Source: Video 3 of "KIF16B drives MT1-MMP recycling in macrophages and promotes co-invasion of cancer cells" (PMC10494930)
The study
The authors culture macrophages from human blood monocytes and ask whether KIF16B takes part in the intracellular transport of the membrane-anchored matrix protease MT1-MMP. The C-terminus of KIF16B can bind the small GTPase Rab14 and, through a PX domain, the membrane lipid PI(3)P, which is enriched on early endosomes.

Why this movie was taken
It tests the contribution of PI(3)P binding. One living macrophage expresses KIF16B-YFP (green; the overexpressed, full-length motor, which labels vesicles). During the recording, 1 µM wortmannin is added to inhibit PI3 kinase; an all-green image marks the moment of addition, so earlier frames are untreated. There is a single panel, confocal, one image every 15 s. The printed clock, read as min:s, runs from 00:00 to 35:00 in the usable frames (the caption gives 40 min 30 s in total). Scale bar 25 µm. MT1-MMP is not shown.

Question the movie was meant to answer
Does inhibiting PI3 kinase affect the KIF16B-YFP vesicles, and if so, in what way?

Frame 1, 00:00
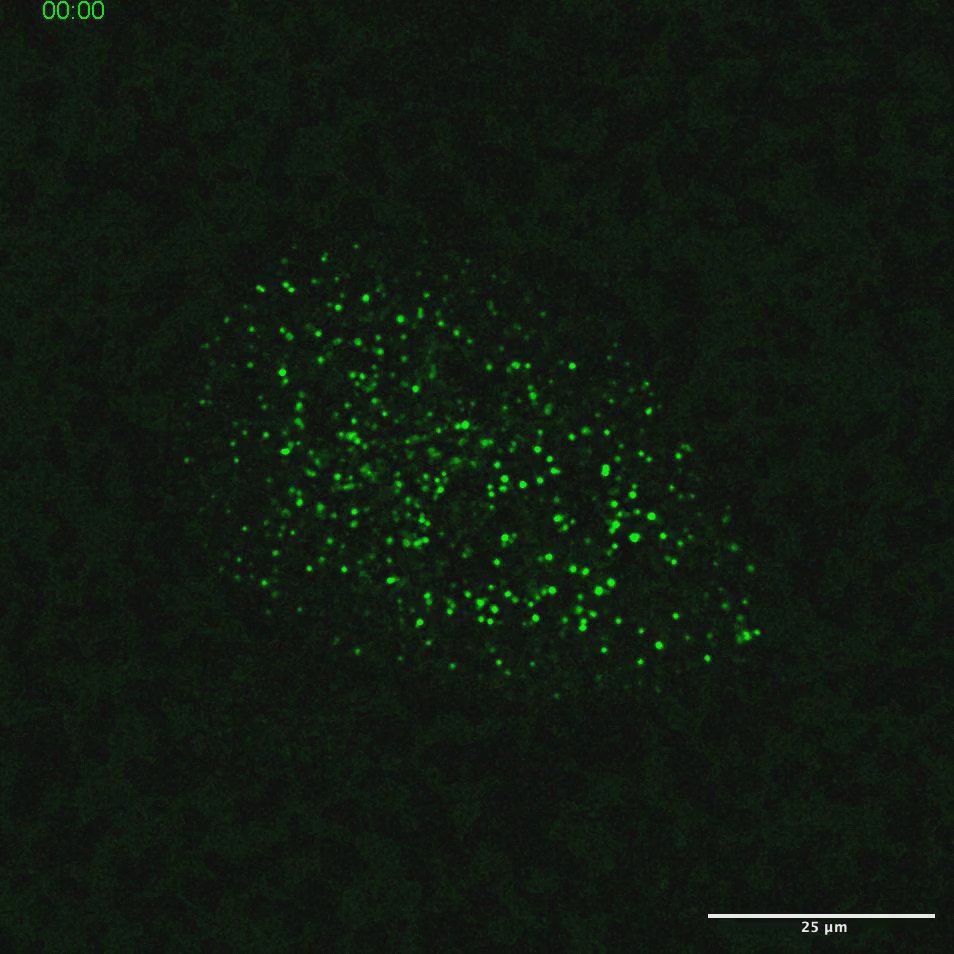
In this untreated macrophage, most of the detectable KIF16B-YFP is concentrated on vesicles. Several hundred discrete puncta, most under about 1 µm across, stand out against very little cytosolic haze, so the motor appears largely membrane-bound. The vesicles spread through a cell footprint roughly 60 µm long and reach its margins without collapsing into one cluster. That fits a plus-end-directed kinesin-3 carrying cargo outward along microtubules, although a single frame cannot show movement and the microtubules are unlabelled. Puncta differ in brightness, probably reflecting motor load, vesicle size and focal depth, and a few are elongated, either tubules, touching neighbours or vesicles moving during the scan.

From other work, the PI3 kinase Vps34 makes most of the PI(3)P on early endosomes, while phosphatases and further kinases consume it. The PX domain of KIF16B binds this lipid, and its C-terminus can also bind Rab14. Wortmannin blocks Vps34 and also class I PI3 kinases, so it should let PI(3)P run down. If the lipid is the essential anchor, puncta should fade as the motor enters the cytosol; if Rab14 or other contacts suffice, they should persist. Vesicle size or position could also change, since endosome fusion and maturation depend on PI(3)P too.

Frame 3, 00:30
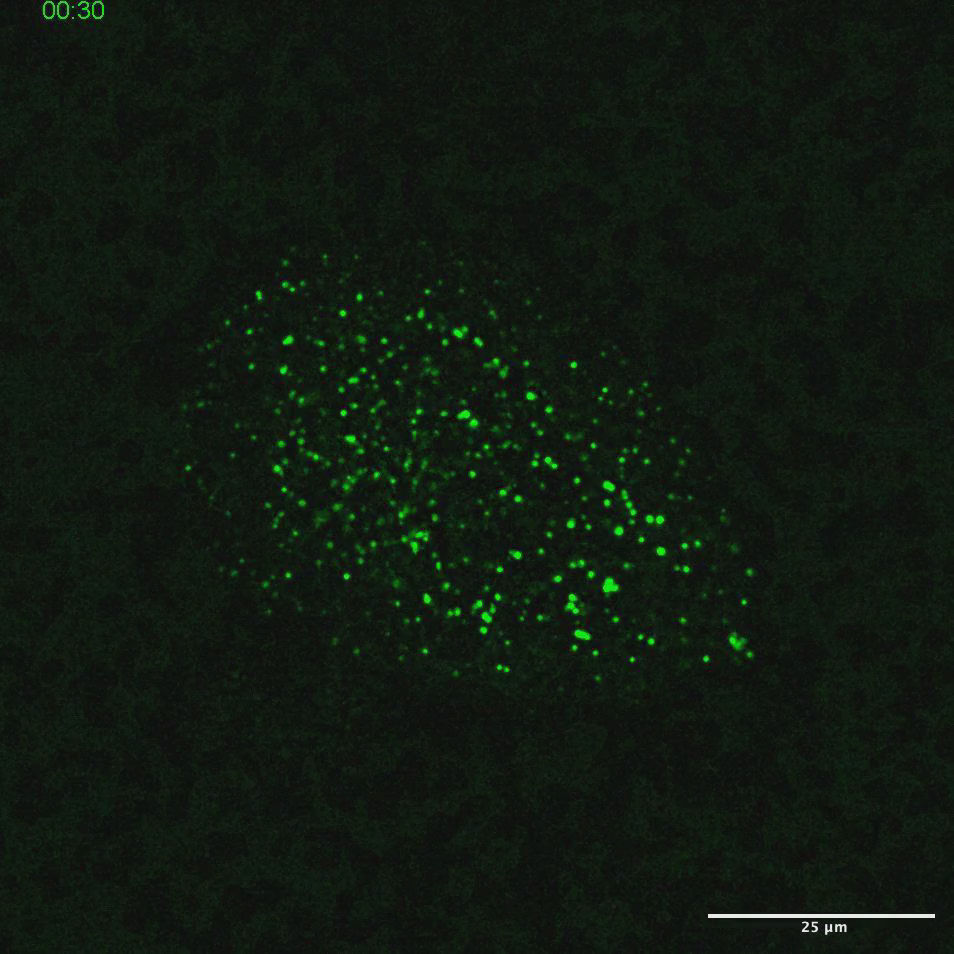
The untreated macrophage keeps many of its KIF16B-YFP vesicles moving while their overall distribution holds steady. Within 30 s the fine pattern of puncta is largely reshuffled, yet the cell outline, the spread of vesicles to the margin and the low cytosolic haze barely change, so the motor stays membrane-bound as its carriers move. A large minority, about 40%, stays within half a micrometre over 15 s, and only about a quarter over 30 s, so carriers pause as well as run. Microtubule motors probably drive much of this, with KIF16B pulling outward and dynein opposing it; in vitro, vesicles carrying both motors alternate runs, pauses and reversals (PMC10662051). Runs of a few micrometres in 15 s would exceed the spacing between puncta here, so the paths of the moving vesicles cannot be followed.

Vesicles also meet: at 00:15 several form a tight ring-like group in the lower cell body, which has loosened into separate puncta by 00:30, while new bright clumps appear nearby. The loosening suggests brief contact rather than complete fusion; whether the new clumps are fusing is unresolved. A small group at the pointed end of the cell persists, perhaps held there. Because such clustering occurs without drug, only a sustained change should count as a wortmannin effect.

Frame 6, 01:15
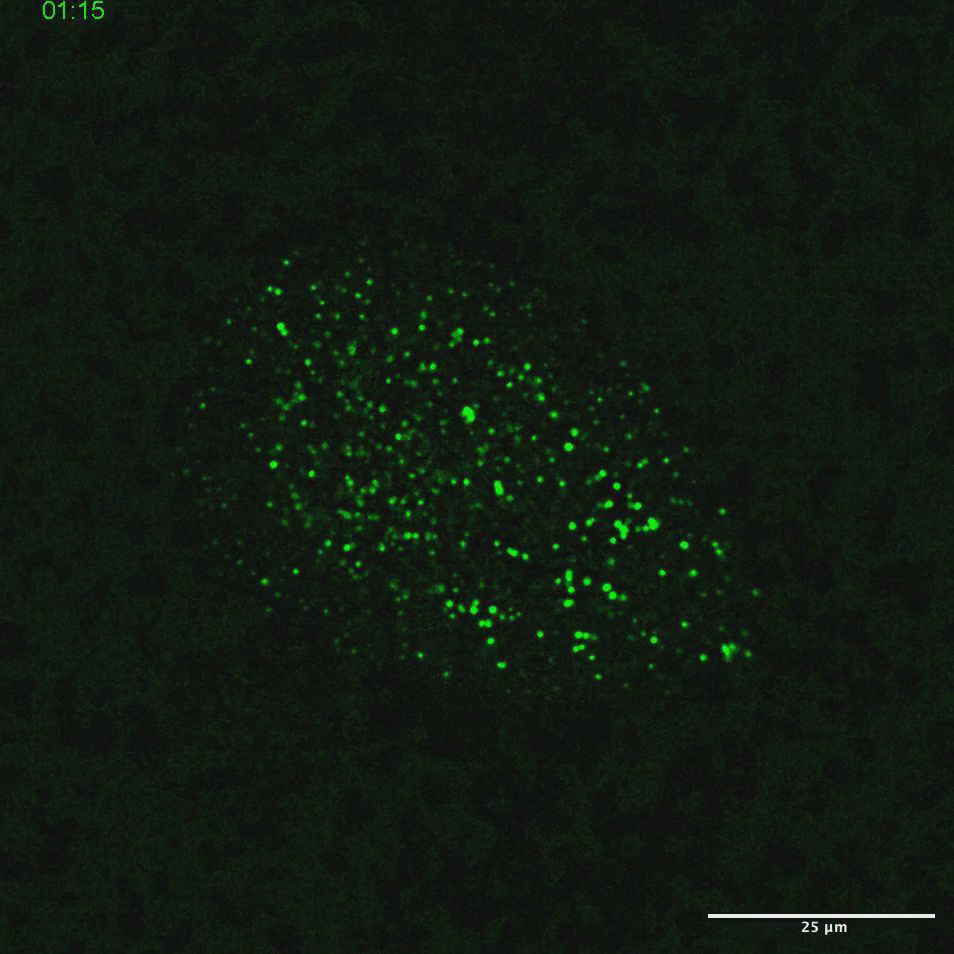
The untreated macrophage keeps its KIF16B-YFP vesicles in a steady state of exchange: individual carriers move and regroup, but the population still spans the cell at about 430 puncta, with little cytosolic haze, so motor attachment looks stable.

The regions differ in make-up. Bright vesicles form about a third of the population in the half of the cell toward the pointed end but under a fifth in the broad half, which holds mostly small, dimmer ones. The brightest carriers are probably more mature or more heavily motor-loaded endosomes. Brightness does not obviously set mobility, since bright and dim puncta hold their places over 15 s about equally often.

Two clumps left unresolved at 00:30, both in the lower cell body, have given way to smaller separate puncta, which favours transient contact over lasting fusion. Near the cell centre, by contrast, neighbouring bright puncta draw together by 00:45 and remain a compact group through 01:15. This could be tethering or early fusion, but confocal resolution cannot separate fused membranes from tightly apposed ones. The group at the pointed tip also persists, supporting local retention.

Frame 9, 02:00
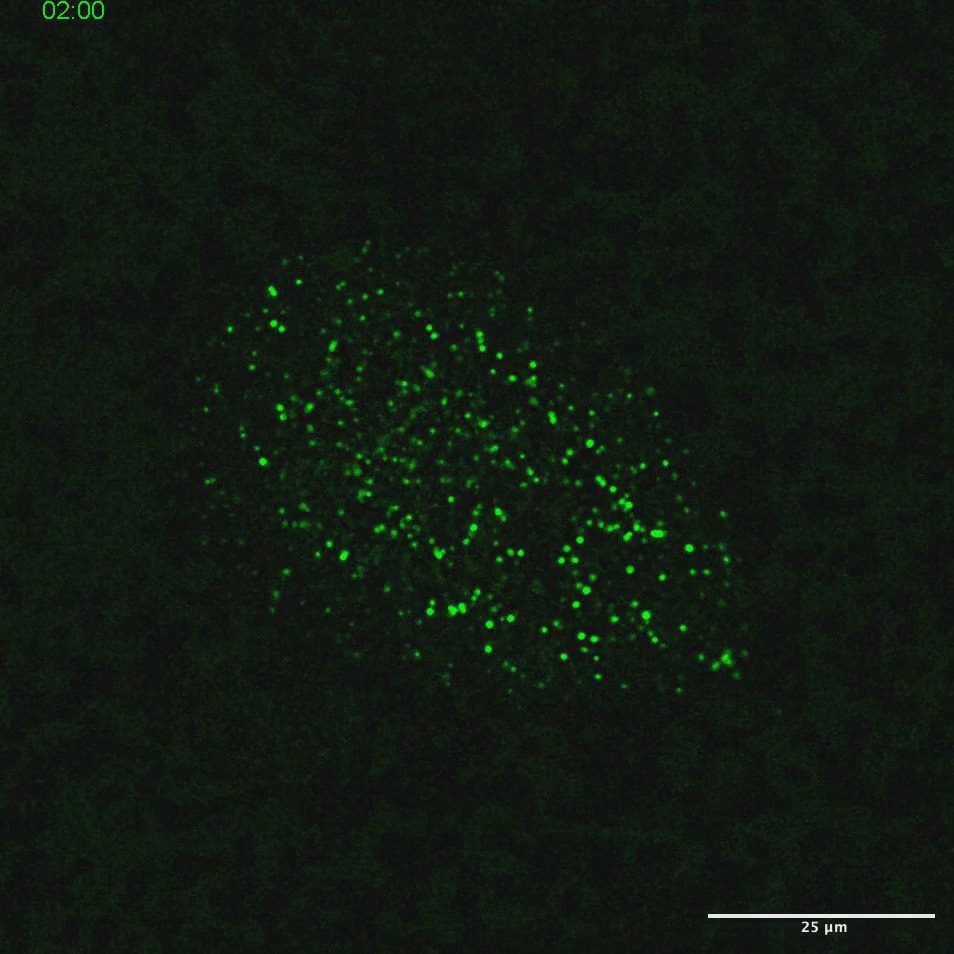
The untreated macrophage still exchanges and regroups its KIF16B-YFP vesicles while the motor stays on membranes: puncta remain sharp, cytosolic haze stays low and the vesicles still span the cell.

The compact group near the cell centre, which looked like possible early fusion, is still bright at 01:30, has thinned by 01:45 and leaves only small puncta by 02:00. Tethering followed by separation would explain this better than stable fusion, although fission or a move out of the confocal plane could look the same.

Mobility also seems to be mixed. Many small vesicles in the interior cannot be matched from frame to frame, but a few bright ones near the margin of the broad half shift by only about a micrometre in 45 s, and the pointed-tip group persists. Those slower carriers may be tethered, or held between opposing motors. Even a group lasting about a minute can therefore disperse without drug, which sets a stricter baseline for wortmannin.

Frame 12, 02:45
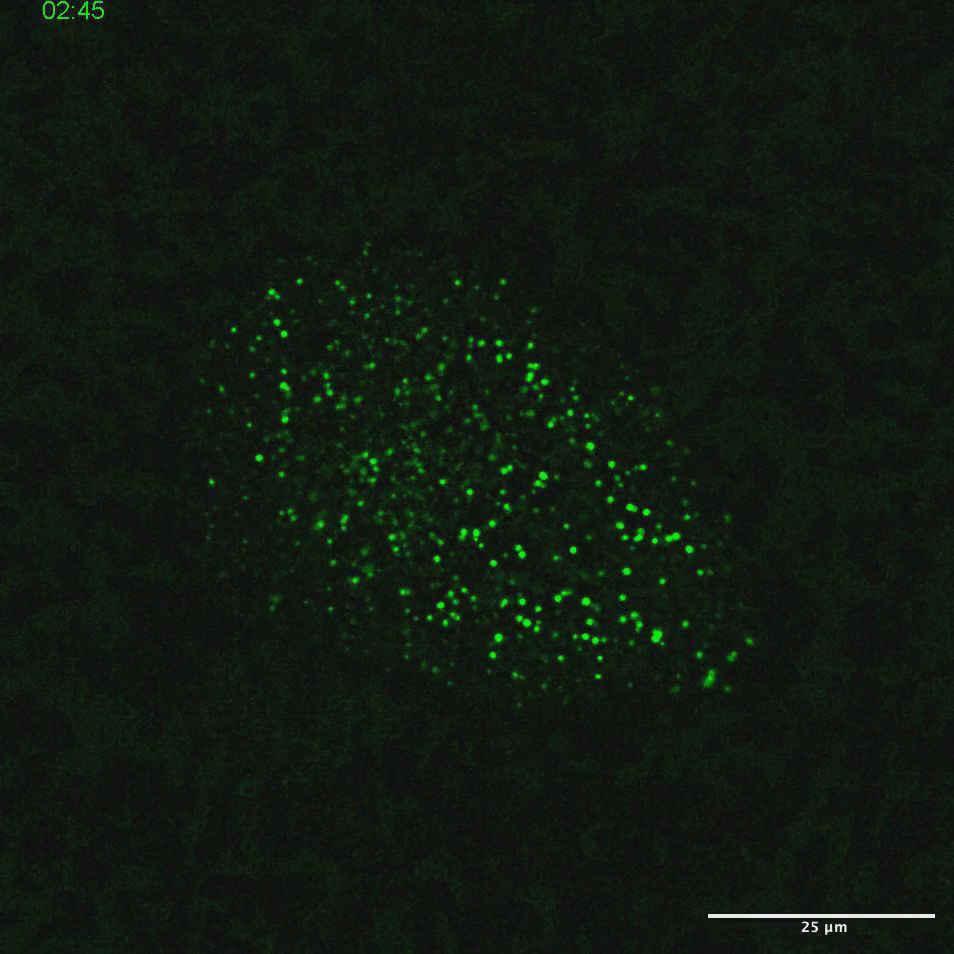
The untreated macrophage keeps KIF16B-YFP on its vesicles, still sharp and spread to the margins with no sustained rise in cytosolic haze, while pauses and short creeping movements become clearer. Several of the brightest vesicles in the pointed half can be followed through 02:45: some shift by less than a micrometre, while a few creep about 2 µm, one of them advancing until 02:30 and then stalling. That is far below a free kinesin-3 run, so these carriers are probably tethered or held in a tug-of-war with dynein, despite their strong motor signal. Slow carriers are not a separate bright class, however: the small, dim puncta of the broad half stay within half a micrometre over 15 s nearly as often, roughly 40% of them, and the rest reshuffle beyond tracking.

Bright neighbours clustered in the lower cell body at 02:00 separate by 02:15, another contact without lasting fusion. The pointed-tip group also proves less fixed than I suggested: it stretches along the margin by 02:30 and leaves a compact clump some 3 µm away, with separate puncta nearby. Vesicles there may be retained as a changing pool rather than anchored at one spot.

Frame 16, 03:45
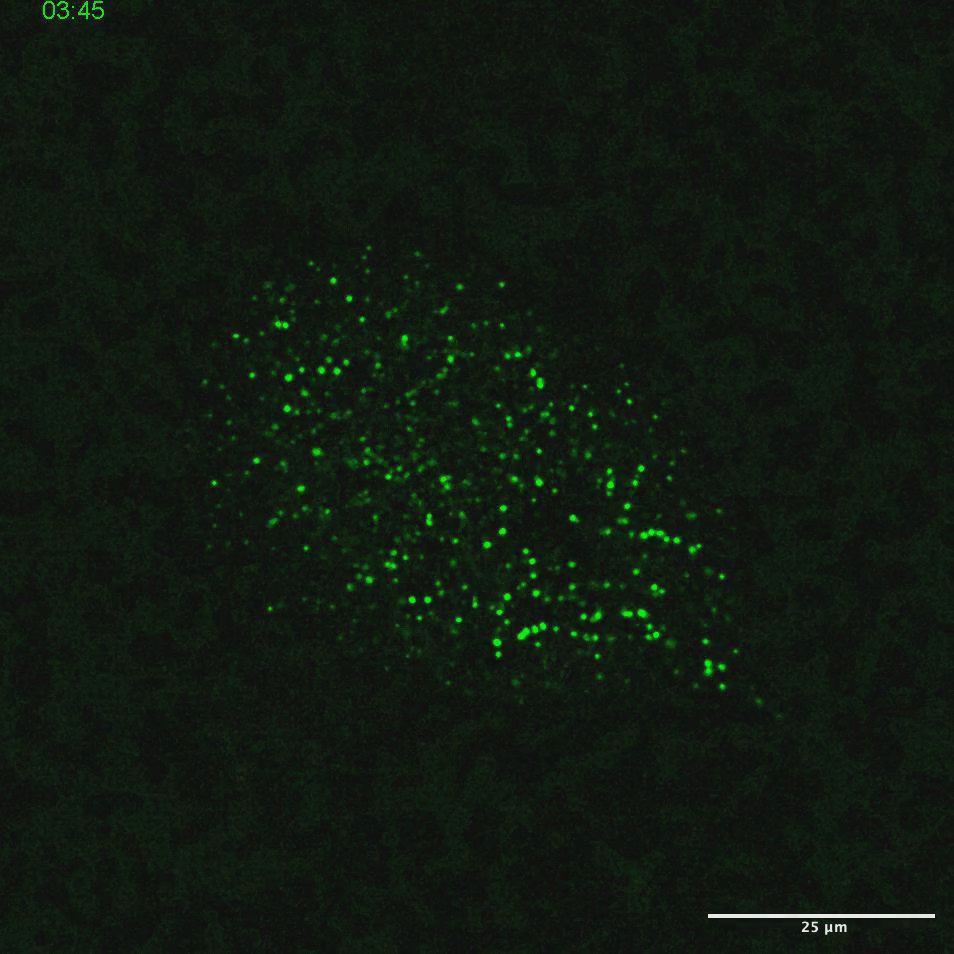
The macrophage, still untreated, keeps KIF16B-YFP on sharp vesicles with little cytosolic haze, and some carriers now fall into rows that hint at the tracks beneath them. In the lower cell body, bright vesicles bunch by 03:00, form a compact clump at 03:15, loosen by 03:30 and lie as a short string at 03:45. They disperse once again rather than clearly fusing, and the linear spread suggests they share a microtubule or bundle. Shorter rows appear in the broad half and one persists near the upper margin of the pointed half, though crowding could align some puncta by chance.

At the pointed end, vesicles appear stepwise farther out along the cell's long axis. By 03:45 two dim puncta lie about 6 µm beyond the outermost one seen there along that line at 02:45, while brighter ones stay behind. Outward transport into a thin process would fit the motor's plus-end direction, but the process itself may be extending, and its membrane is unlabelled.

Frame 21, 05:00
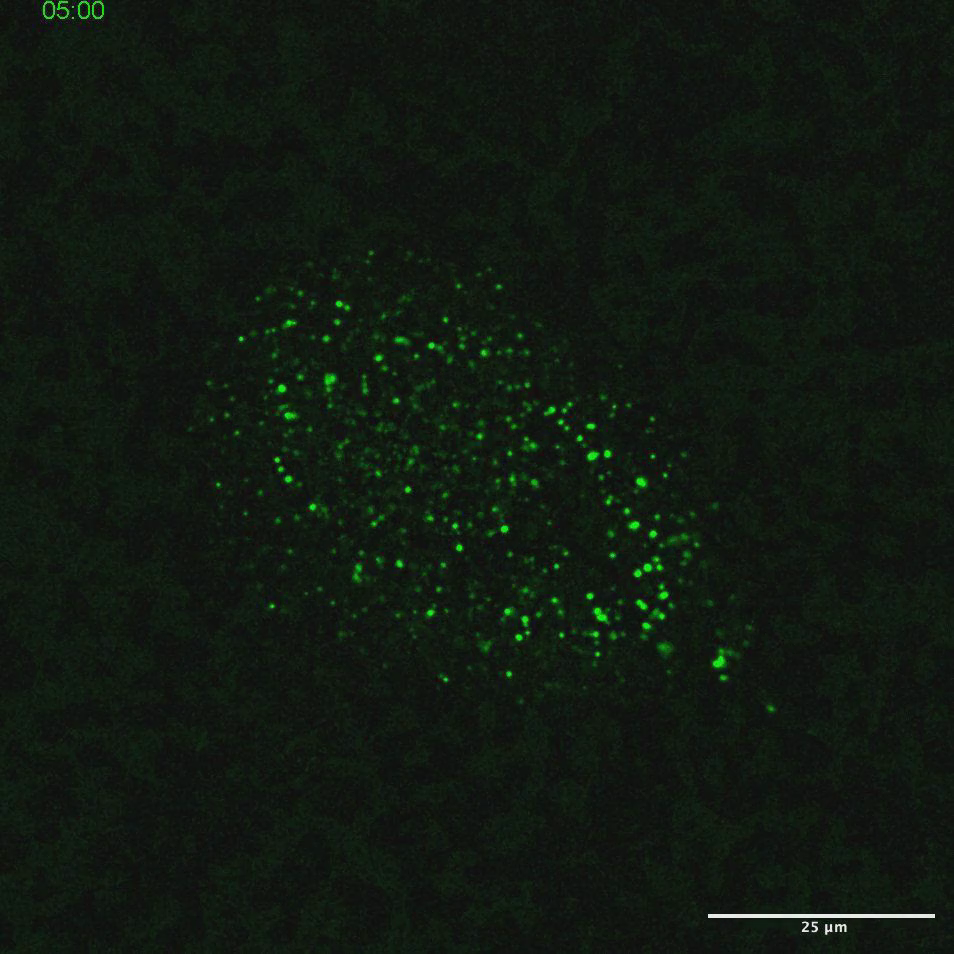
The macrophage, still untreated, keeps more than 400 KIF16B-YFP puncta and continues to rearrange them, so motor attachment holds while traffic changes course. The brightest puncta nevertheless become fewer, from about 100 at 03:45 to 75 at 05:00, against 130 at the start. Without drug, photobleaching or a small change in focal depth explains this better than motor release, and it means later dimming alone cannot count as a wortmannin effect.

The string in the lower cell body has scattered by 04:00, and the row near the upper margin of the pointed half breaks up by 04:15, so such alignments last no longer than the clusters. By 05:00 many of the brightest vesicles instead lie in a loose arc across the pointed half, around a vesicle-poor interior. They may share curved microtubules or skirt an obstacle such as the nucleus, but neither is labelled.

Outward advance at the pointed end stalls: from 04:00 a single outermost punctum stays within about a micrometre, varying in brightness. It may have reached the end of its track or be tethered, which weakens the idea of a steadily extending process. Behind it, the tip group tightens into an irregular clump. A few soft-edged patches in the lower and pointed regions could be vesicle clusters or carriers out of focus.

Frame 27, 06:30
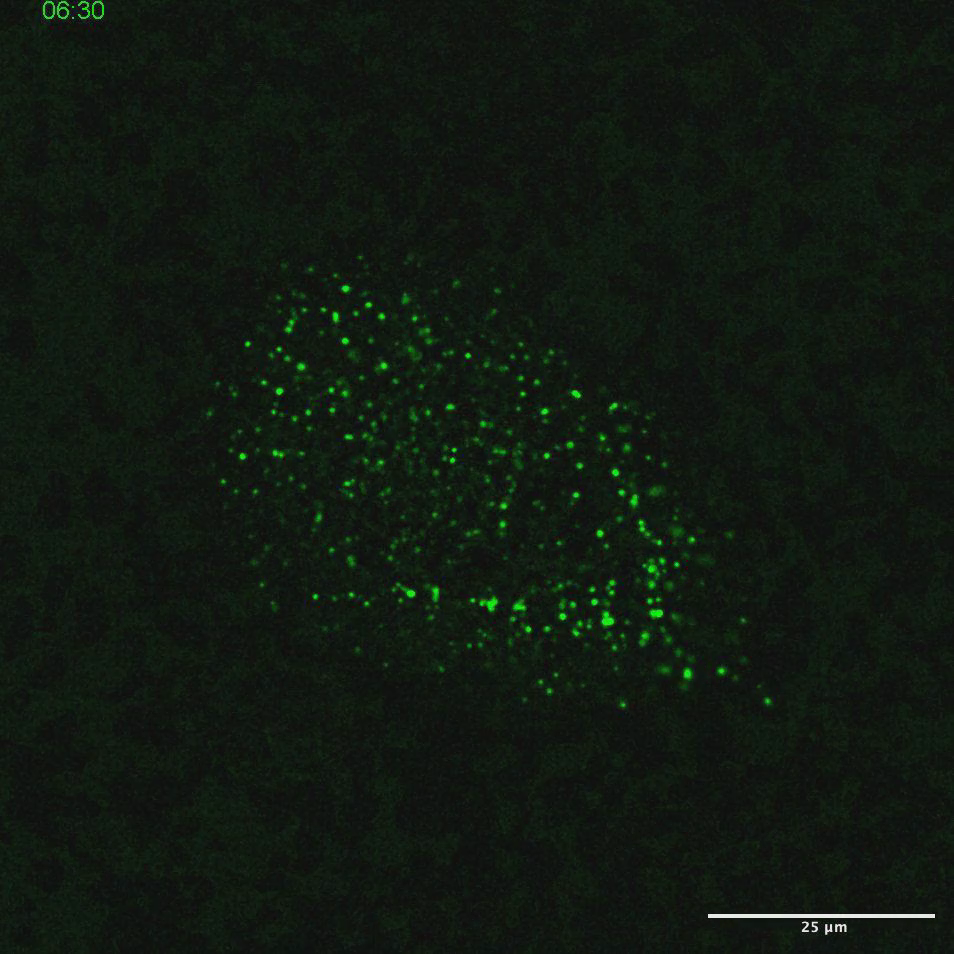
The macrophage, still untreated, gathers its brightest KIF16B-YFP vesicles along two extended paths while the motor stays on membranes and cytosolic haze stays low. The arc in the pointed half tightens into a column by 05:30, stays recognisable through 06:15 and loosens at its lower end by 06:30. From about 05:45 a second row assembles across the lower cell body, and by 06:30 it spans more than 20 µm. Chance crowding would hardly produce so long a line, so these vesicles probably share a microtubule bundle. The column also lasts longer than the brief rows on which I judged such alignments short-lived. The two paths border an interior still poor in bright vesicles, consistent with tracks skirting an obstacle.

At the pointed end, the compact clump holds until 05:30, breaks up by 05:45, and leaves separate puncta strung toward the tip by 06:15. The outermost punctum barely moves, so it may be tethered while vesicles behind it redistribute.

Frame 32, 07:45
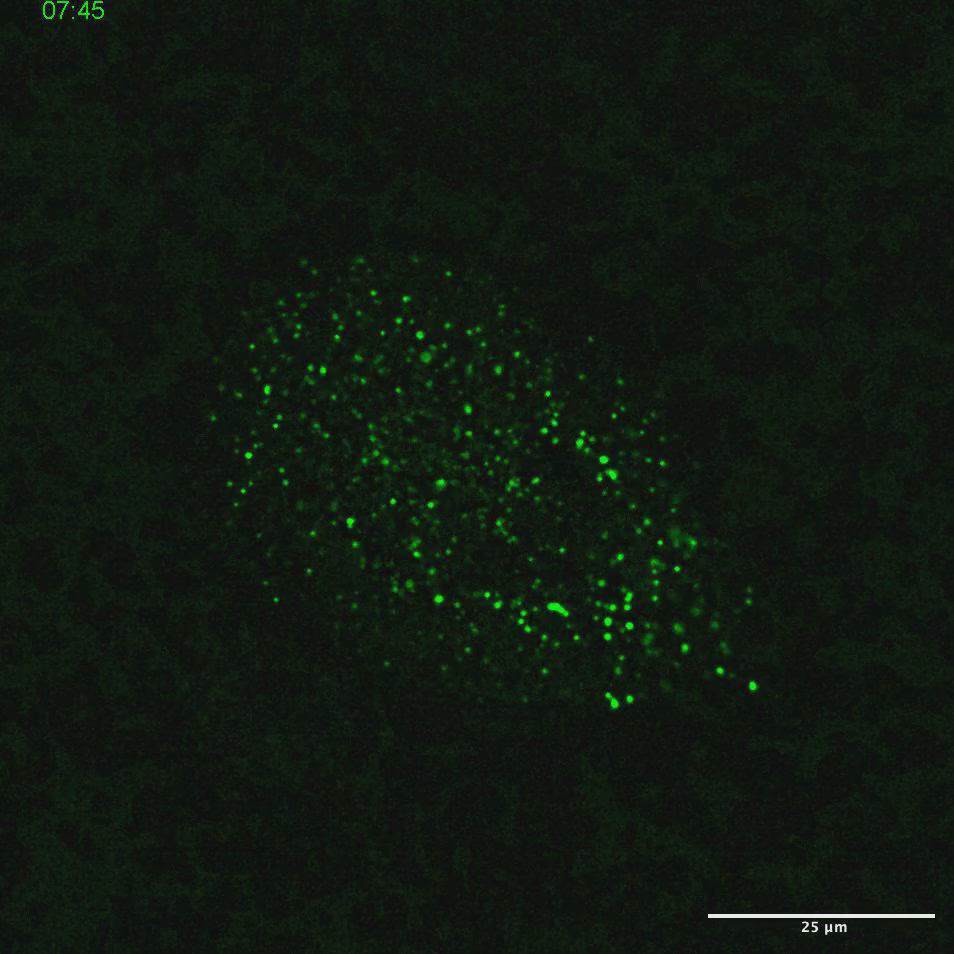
The macrophage, still untreated, redistributes its KIF16B-YFP vesicles among routes while the motor stays on sharp puncta and cytosolic haze stays low. The column in the pointed half breaks up from 07:00. By 07:30 a shorter diagonal row has gathered along the upper side of the vesicle-poor interior, and it is still there at 07:45. The lower row remains recognisable but loses vesicles, and at 07:45 it holds a bright body about 2 µm long, either a tubule or touching vesicles. That the interior stays empty as the routes around it change supports an obstacle, possibly the nucleus.

At the pointed tip, a second punctum appears beside the outermost one by 07:00. The pair draws closer, and by 07:45 one brighter punctum remains, roughly 2 µm inward. This could be fusion, tight apposition or the loss of one vesicle, and the shift weakens firm tethering. A small group also builds up at the lower margin, compatible with peripheral delivery and retention.

